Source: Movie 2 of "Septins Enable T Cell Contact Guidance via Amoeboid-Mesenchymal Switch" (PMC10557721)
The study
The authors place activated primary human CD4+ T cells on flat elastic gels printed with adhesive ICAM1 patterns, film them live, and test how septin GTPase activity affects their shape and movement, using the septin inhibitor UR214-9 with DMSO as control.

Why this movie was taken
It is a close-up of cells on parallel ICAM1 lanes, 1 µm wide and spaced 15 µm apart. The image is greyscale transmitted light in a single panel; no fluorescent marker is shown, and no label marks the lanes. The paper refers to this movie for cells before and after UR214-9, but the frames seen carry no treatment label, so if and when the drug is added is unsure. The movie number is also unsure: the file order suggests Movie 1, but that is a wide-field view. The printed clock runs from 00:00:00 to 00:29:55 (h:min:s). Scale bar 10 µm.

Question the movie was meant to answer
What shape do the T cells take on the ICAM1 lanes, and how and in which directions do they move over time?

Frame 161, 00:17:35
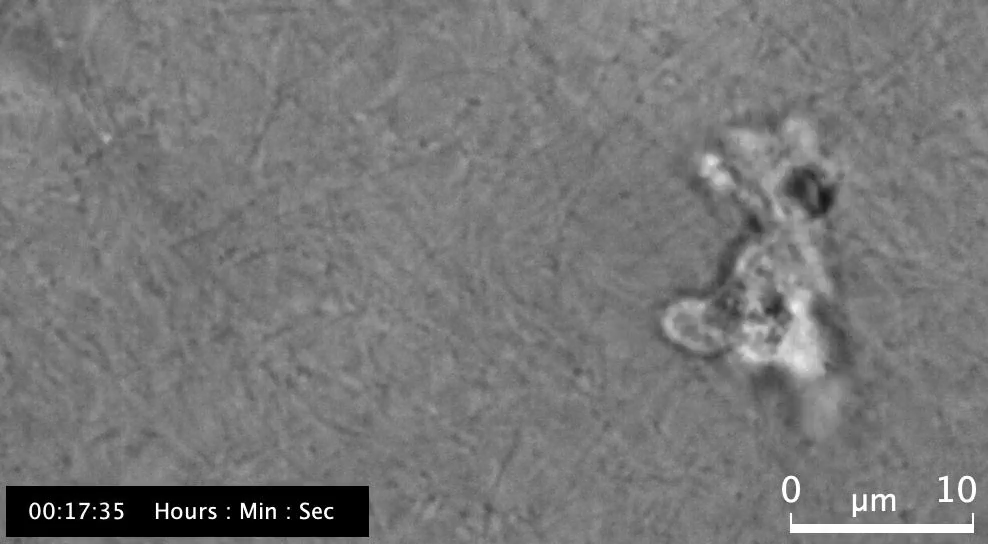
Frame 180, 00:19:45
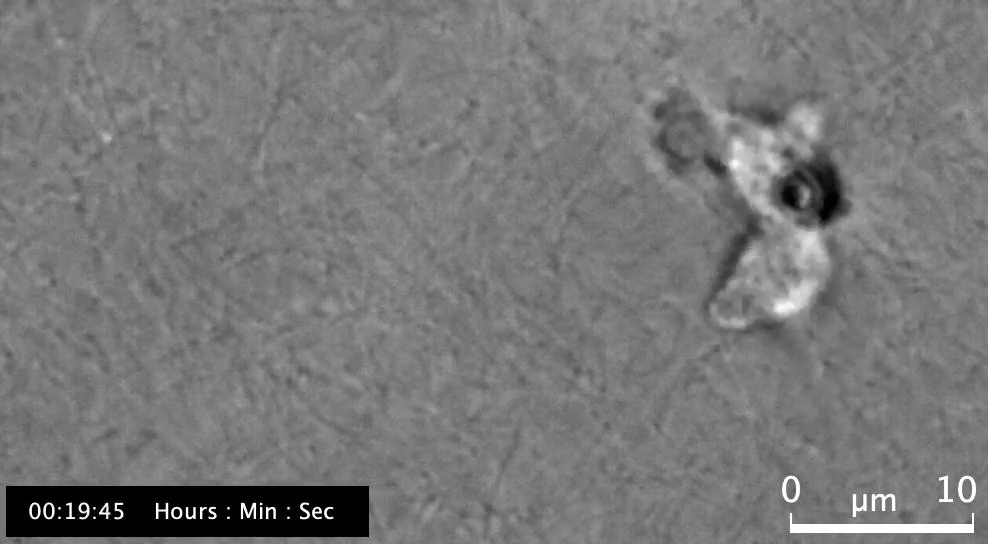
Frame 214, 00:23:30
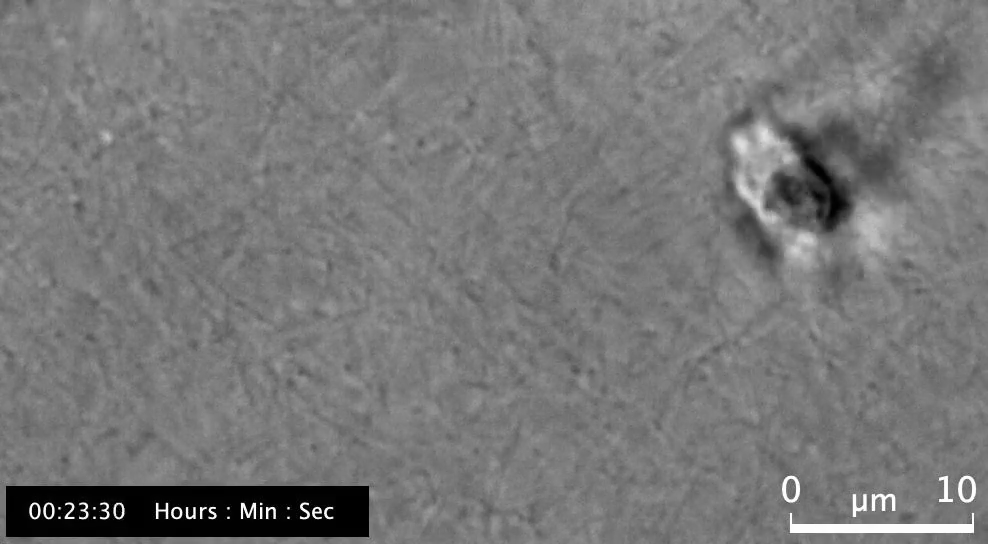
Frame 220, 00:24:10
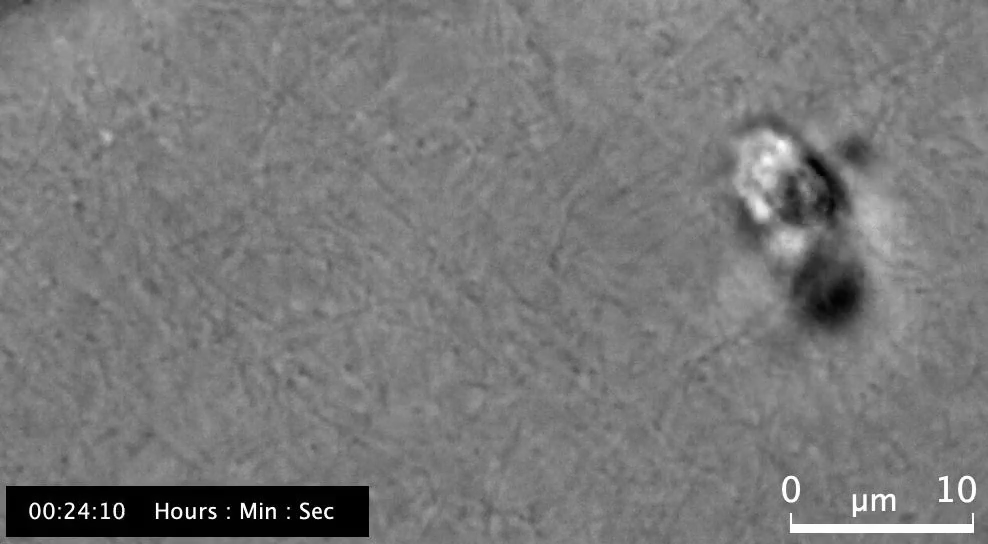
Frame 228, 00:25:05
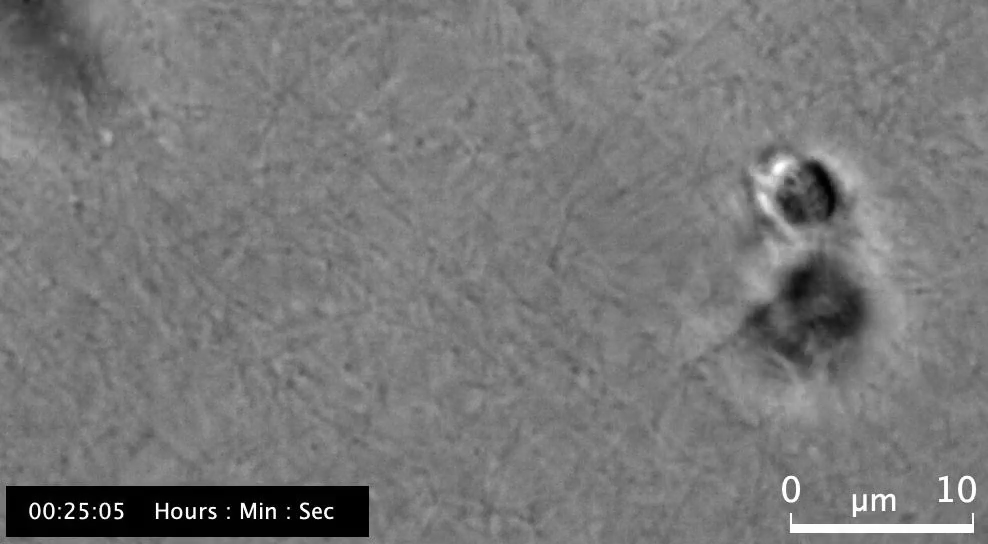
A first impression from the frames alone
One spot in the cell stays pinned for about ten minutes while the rest of the cell rearranges around it. Seen: the dark rounded structure beside the flap at 16:55–17:35 can be followed as the ringed lobe (19:35), the layered mass (21:15–23:30), the mass being emptied (24:45) and the rear ball (25:35–26:30). Judged from the contact sheets, its centre stays within about 1 µm throughout. Meanwhile the flap on one side grows and vanishes, the segment on the other side drains and vanishes, and a new lobe grows on that side. The notes treated this in pieces, as a bulge, an anchor and a rear. Inference: it may be one persistent site, such as a pore, a strong adhesion, or a trapped nucleus, acting as a pivot. A cell that keeps one fixed site through at least two changes of front would explain both the long stall and the sudden tail release at 26:50–27:15.

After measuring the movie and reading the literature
A T cell threads past one fixed spot
In one crawling T cell, one ringed spot about 3-4 µm wide stays in the same place for about ten minutes while the cell's lobes on either side grow, empty and vanish, probably because the cell is squeezing through a fixed gap in its surroundings.

First, the limits: this is one long event in one cell, filmed in one plane without labels. What holds the spot was not tested, and that it is one lasting structure is not shown: its texture at frame 160 matches frame 234 poorly (NCC 0.45).

What is seen is a fixed place. A dark ring appears beside a sideways flap by 16:25-16:35, thickens into a layered dark mass, and ends as a round ball still there at 26:55. Followed frame to frame, it stays within 0.6 µm of its start and never steps more than 0.23 µm; nine template choices give ranges of 0.4-1.25 µm. The same tracker follows moving parts of this cell over 5-7 µm in three of four controls and finds added drift, so it could have seen motion; it failed on the departing rear tip. Meanwhile the lower bright segment drains from 15-21 to 3 µm² and a dark lobe fills that side. The first reader's observation about position is right.

The spot is less special than proposed. Two earlier ringed spots in this cell stay put for shorter times, and parts of the outline are fixed for 60-90 frames. The cell slides through a nearly fixed outline. So a pinned site does not by itself explain the stall, and the tail leaves over roughly 80 s rather than in a snap.

The best inference is a cell threading through a gap in a fibrous 3D matrix, the spot being where the passage crosses the focal plane. Contrast flips from bright to dark across it, and the cell leaves defocused. An adhesion is not excluded. Among the other two movies, media-3 behaves alike in one cell: its nucleus travels 11 µm past an actin site that moves no more than 0.75 µm. media-2, the only one with labelled collagen, has an actin ring at the nuclear waist, but there the ring drifts more than the nucleus, so it is not a repeat.

The source paper does not describe this. All five figures and the supplement text were checked: its T cells move on flat ICAM1 patterns. The media files do not fit its legends and probably come from another study, so lanes and drug should not be read into this movie.

Movement past fixed constrictions is well known (opened: PMC9614430, PMC8177636). What remains is the long duration in one cell. A study I recall from memory may already cover it. A z-stack with labelled collagen and a nuclear dye would decide.

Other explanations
1. Adhesion fixed by integrins, not a gap (about 15%). For: equally fixed, tail leaves last. Against: several wall and bend sites are fixed at once; the spot is round and layered, not a thin tether. Not excluded.
2. A stuck nucleus as sole cause (about 8%). For: granular, 3-4 µm; a nucleus is held at a waist in media-2 and media-3. Against: the spot's dark area changes from 4.8 to 15.7 µm² (stage means), and in media-3 the nucleus passes while the site stays. A delayed nucleus within a gap is compatible with the best explanation.
3. Successive different structures occupying one place (about 12%). For: long-lag NCC 0.45, minimum 0.66, flicker in frames 150-165. Against: no step over 0.23 µm and continuous kymograph walls. Sliding of different cell parts through one gap would look the same, so this overlaps with the best explanation.
4. Optical shadow of a vertical piece of cell: probably explains the dark look, not the fixity.
5. Drift, repeated frames or display scaling: excluded as causes of the fixity; the same tracker sees movement elsewhere.

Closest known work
Nearest opened: PMC9614430 (passages), a review describing leukocytes whose cortical flow follows wavy channel walls and drives movement without adhesion. Same: fixed surroundings shape the cell and may propel it. Differs: engineered channels and theory, no long-lived ringed site.
PMC8177636 (passages opened): dendritic cell nuclei passing fixed microchannel constrictions. Same: body moves, constriction stays. Differs: made channel, nuclear force.
PMC10557721 (opened): same group and cell type, flat patterns, not described.
PMC3777879 (abstract only): T cells passing an endothelial wall, nucleus last, needing myosin IIA.
What is left as new: only the 10-min duration at one site in one label-free cell, with lobes turned over on both sides.
Lead from memory, not found or opened: a study by the same group on septins and actomyosin partitioning in amoeboid T cells in collagen, which I recall describing actin rings, hourglass steric locks and pivots. It might cover this entirely; unchecked.

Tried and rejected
Loosely limited dark-blob centroid: strays when the flap shadow merges. Positive control on the departing rear tip: tracker failed (1.6 of about 6 µm), so the exit was measured from the edge instead. Long-lag patch match: does not show one lasting texture. Longest-dark-run map: background fibres also score, so only cell outlines were read from it. My first reading of media-2 as a repeat: withdrawn after measuring nucleus and actin together. Sharpness: the ring is sharper than background (6.5-8.7 against 3.4-4.1) at the frames sampled from 152 to 241, falling to background by 248; consistent with focus, not proof of depth. Guessed PMC ids for the companion paper were unrelated papers.

